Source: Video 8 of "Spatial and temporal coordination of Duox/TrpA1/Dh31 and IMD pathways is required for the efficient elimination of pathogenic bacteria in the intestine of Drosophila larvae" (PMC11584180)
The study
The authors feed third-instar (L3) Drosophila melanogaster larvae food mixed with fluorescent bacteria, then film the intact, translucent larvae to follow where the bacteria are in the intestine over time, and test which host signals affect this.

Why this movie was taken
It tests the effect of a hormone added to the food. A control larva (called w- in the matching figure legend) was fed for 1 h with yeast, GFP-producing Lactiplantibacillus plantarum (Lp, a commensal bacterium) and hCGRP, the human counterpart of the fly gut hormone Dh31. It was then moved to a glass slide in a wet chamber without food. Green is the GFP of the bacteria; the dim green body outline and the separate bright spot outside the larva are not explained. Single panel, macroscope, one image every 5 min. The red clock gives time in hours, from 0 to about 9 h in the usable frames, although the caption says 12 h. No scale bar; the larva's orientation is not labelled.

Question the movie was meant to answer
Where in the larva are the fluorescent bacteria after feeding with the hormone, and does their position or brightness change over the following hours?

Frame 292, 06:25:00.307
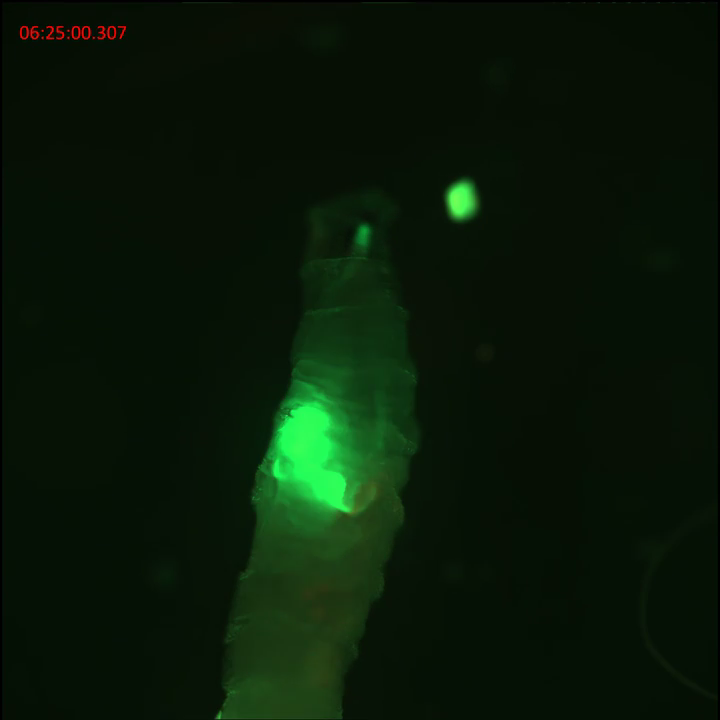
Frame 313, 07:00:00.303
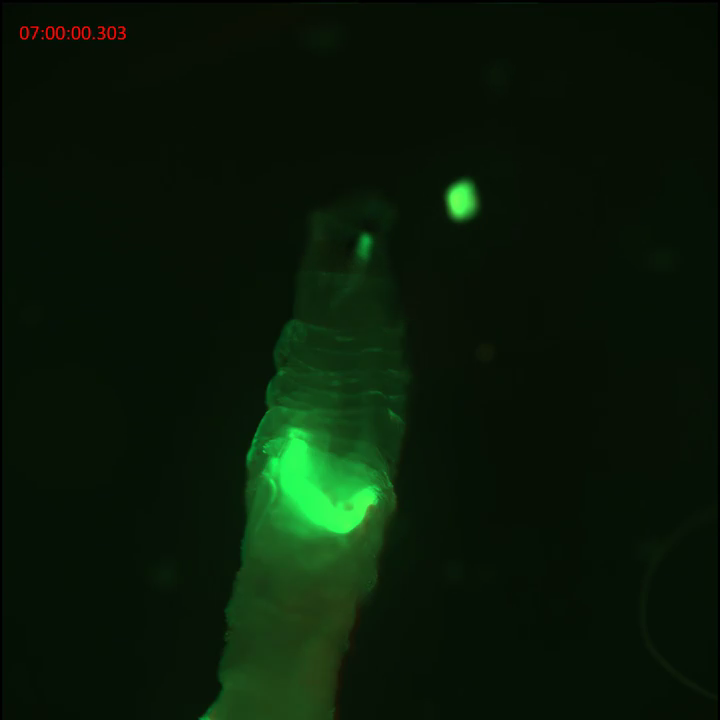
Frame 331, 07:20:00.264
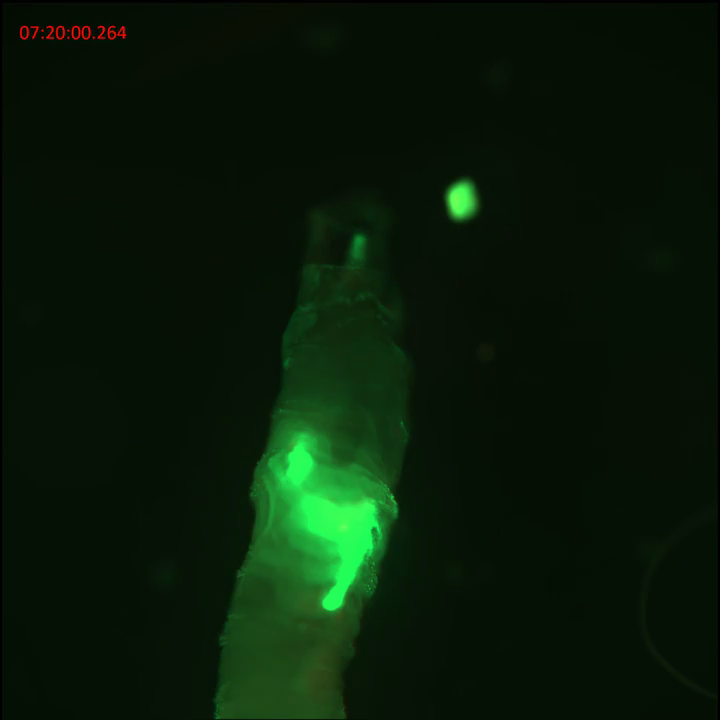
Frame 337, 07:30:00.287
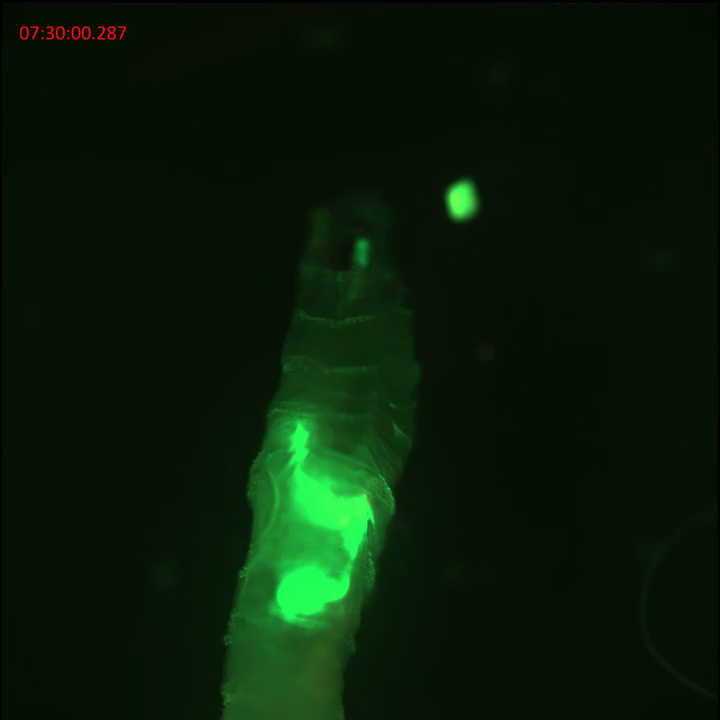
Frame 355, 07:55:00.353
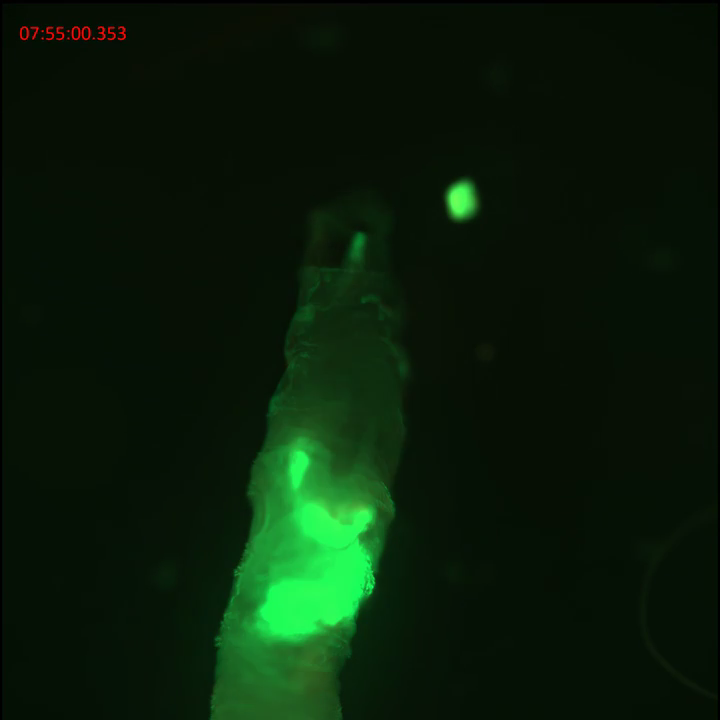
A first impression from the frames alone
After about six hours of holding, the gut lets bacteria out in ordered steps: lobe, hooked arm, narrow tongue, bolus. Frames: L. plantarum stays in one compact pocket until about 5:55. A lobe then forms at the rear (6:00-6:25), a thin tongue curls forward (6:40-6:50), a U-shaped arm fills (7:00), a round-ended tongue runs tailward (7:20), and its tip becomes a broad bolus (7:30). The first steps happen with the trunk nearly still. Inference: the hold behaves like a reversible gate that gives way, with exit by filling successive compartments rather than steady leakage. Waning of one hormone dose is one cause. Starvation, weakening of the larva, pressure from bacterial growth, or a turning loop are others.

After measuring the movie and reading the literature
Hormone-held gut bacteria move on after seven hours
In the one filmed fly larva given a gut hormone with harmless bacteria, the bacteria stay near the front of the gut, creep into the next bend after about six hours and enter a further gut region after about seven; the paper already reports this late release.

One larva, filmed once, was fed Lactiplantibacillus plantarum with the hormone hCGRP. What cannot be tested here comes first: there is no second hCGRP film, no dose or receptor test and no gut label, so the cause of release is unknown.

The first reader's sequence is there. The bacteria sit in a compact pocket until 5:55, form a lobe at 6:00-6:25, a thin hook at 6:40-6:50, a U at 7:00, a round-ended tongue at 7:20 and a bolus at 7:30. The rear front stays at 472-506 px from 0:20 to 6:20, reaches 550 by 7:15, jumps to 609 in one step and then stops near 625. Reach across the trunk rises from 0.45-0.64 in the hold to 0.78 at 6:50. The reference spot is steady, and the printed montage shows the same order.

Two points narrow the gate reading. A similar hook stood in both images at 0:00 and 0:10 and was gone at 0:20. This is clear by eye and at one threshold, but not at a second, nor by front position or overlap. Also, a J or U bend is a holding place in 2 of 2 Rel-mutant movies opened and in figure examples of dextran-plus-hCGRP and pathogen-fed larvae. I therefore infer that lobe, hook and U refill the end of the holding segment, and that the tongue at 7:15-7:20 is the passage onward. Lp without hormone empties a U backwards much earlier, within the first fifth or so of video 4, so the late exit looks like ordinary transit resumed.

Hormone loss fits but is untested. Trunk motion was near its earlier level when the steps began (4.0 against 4.9) and fell after 8:00 (3.0), so stillness is not a marker of the event. Deterioration remains open: the flank folds and widens, and late green is diffuse. Growth pressure cannot be judged in a saturated pocket whose area was shrinking beforehand. A turning loop may explain the early hook, but hardly a bolus that stays in new ground to 9:00.

The paper already states that held Lp 'began to be released in the posterior part after 6 hr', calls this reversible and suggests hormone metabolization, citing this film and Figure 3-figure supplement 1C. A valve at this junction was proposed in 2010 (PMC2933646). What remains is a description of shapes and a possible one-hour lag between creep and passage, in one larva. I score it low.

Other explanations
Deterioration of larva or gut: 0.3. For: unfed on a slide; flank folding and widening 7:00-8:00; motion falls after 8:00; later green more diffuse; the paper notes midgut deterioration beyond 6 h in its tested mutants; in video 15 green spreads through the body late. Against: motion in the first steps is close to before (4.0 v 4.9, slightly lower); a round-ended tongue looks confined to a tube.
Pressure from Lp growth: 0.15. For: green area rises from about 4,200-5,050 px to 15,439 px by 8:40. Against: area had fallen from about 6,800 px (1:30) before the lobe. Saturated, so neither is decisive.
Loop turning into view: 0.1 for the exit, more likely (0.3) for the early hook. Against for the exit: green fills new ground and stays to 9:00.
Ordinary transit resuming: not exclusive; video 4 supports it.
Splice or imaging artefact: <0.03.

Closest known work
PMC11584180 (opened, passages): nearest; same movie, same release after 6 h, same reversible reading and same suggested cause. Left over: naming the shapes, the early hook, and separating creep in the bend from the 7:15-7:20 advance.
PMC2933646 (opened, passages): LaJeunesse 2010, Dh31 cells drive peristalsis at the narrow, bent anterior/acidic junction, proposed as a valve; does not, in the passages read, follow held bacteria.
PMC6138423 (not opened, search result only): Dh31/CGRP contractions favour bacterial elimination.
PMC10822924 (not opened, search result only): alary muscles, background.

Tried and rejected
Overlap of the 0:00 and 0:10 shapes with later ones did not peak at 6:40-6:50 (values 0.33-0.59 near release, no better than many held frames). Front position does not separate the early hook from the hold; rightward reach does at threshold 235 but not cleanly at 180. Trunk-outline registration hit its +/-30 limit late. Total green as bacterial number: rejected, saturated. Exact match of the bolus to old yellow food: 0.98 at 0:00 but 0.38-0.61 later, so only 'same region'. Stillness as a trigger: no clear difference. Timing of video 4 by assuming 5 min per image: withdrawn, since it has about 68 distinct images for a captioned 10 h and no clock. Videos 1, 5-7 and 9-14 not opened.

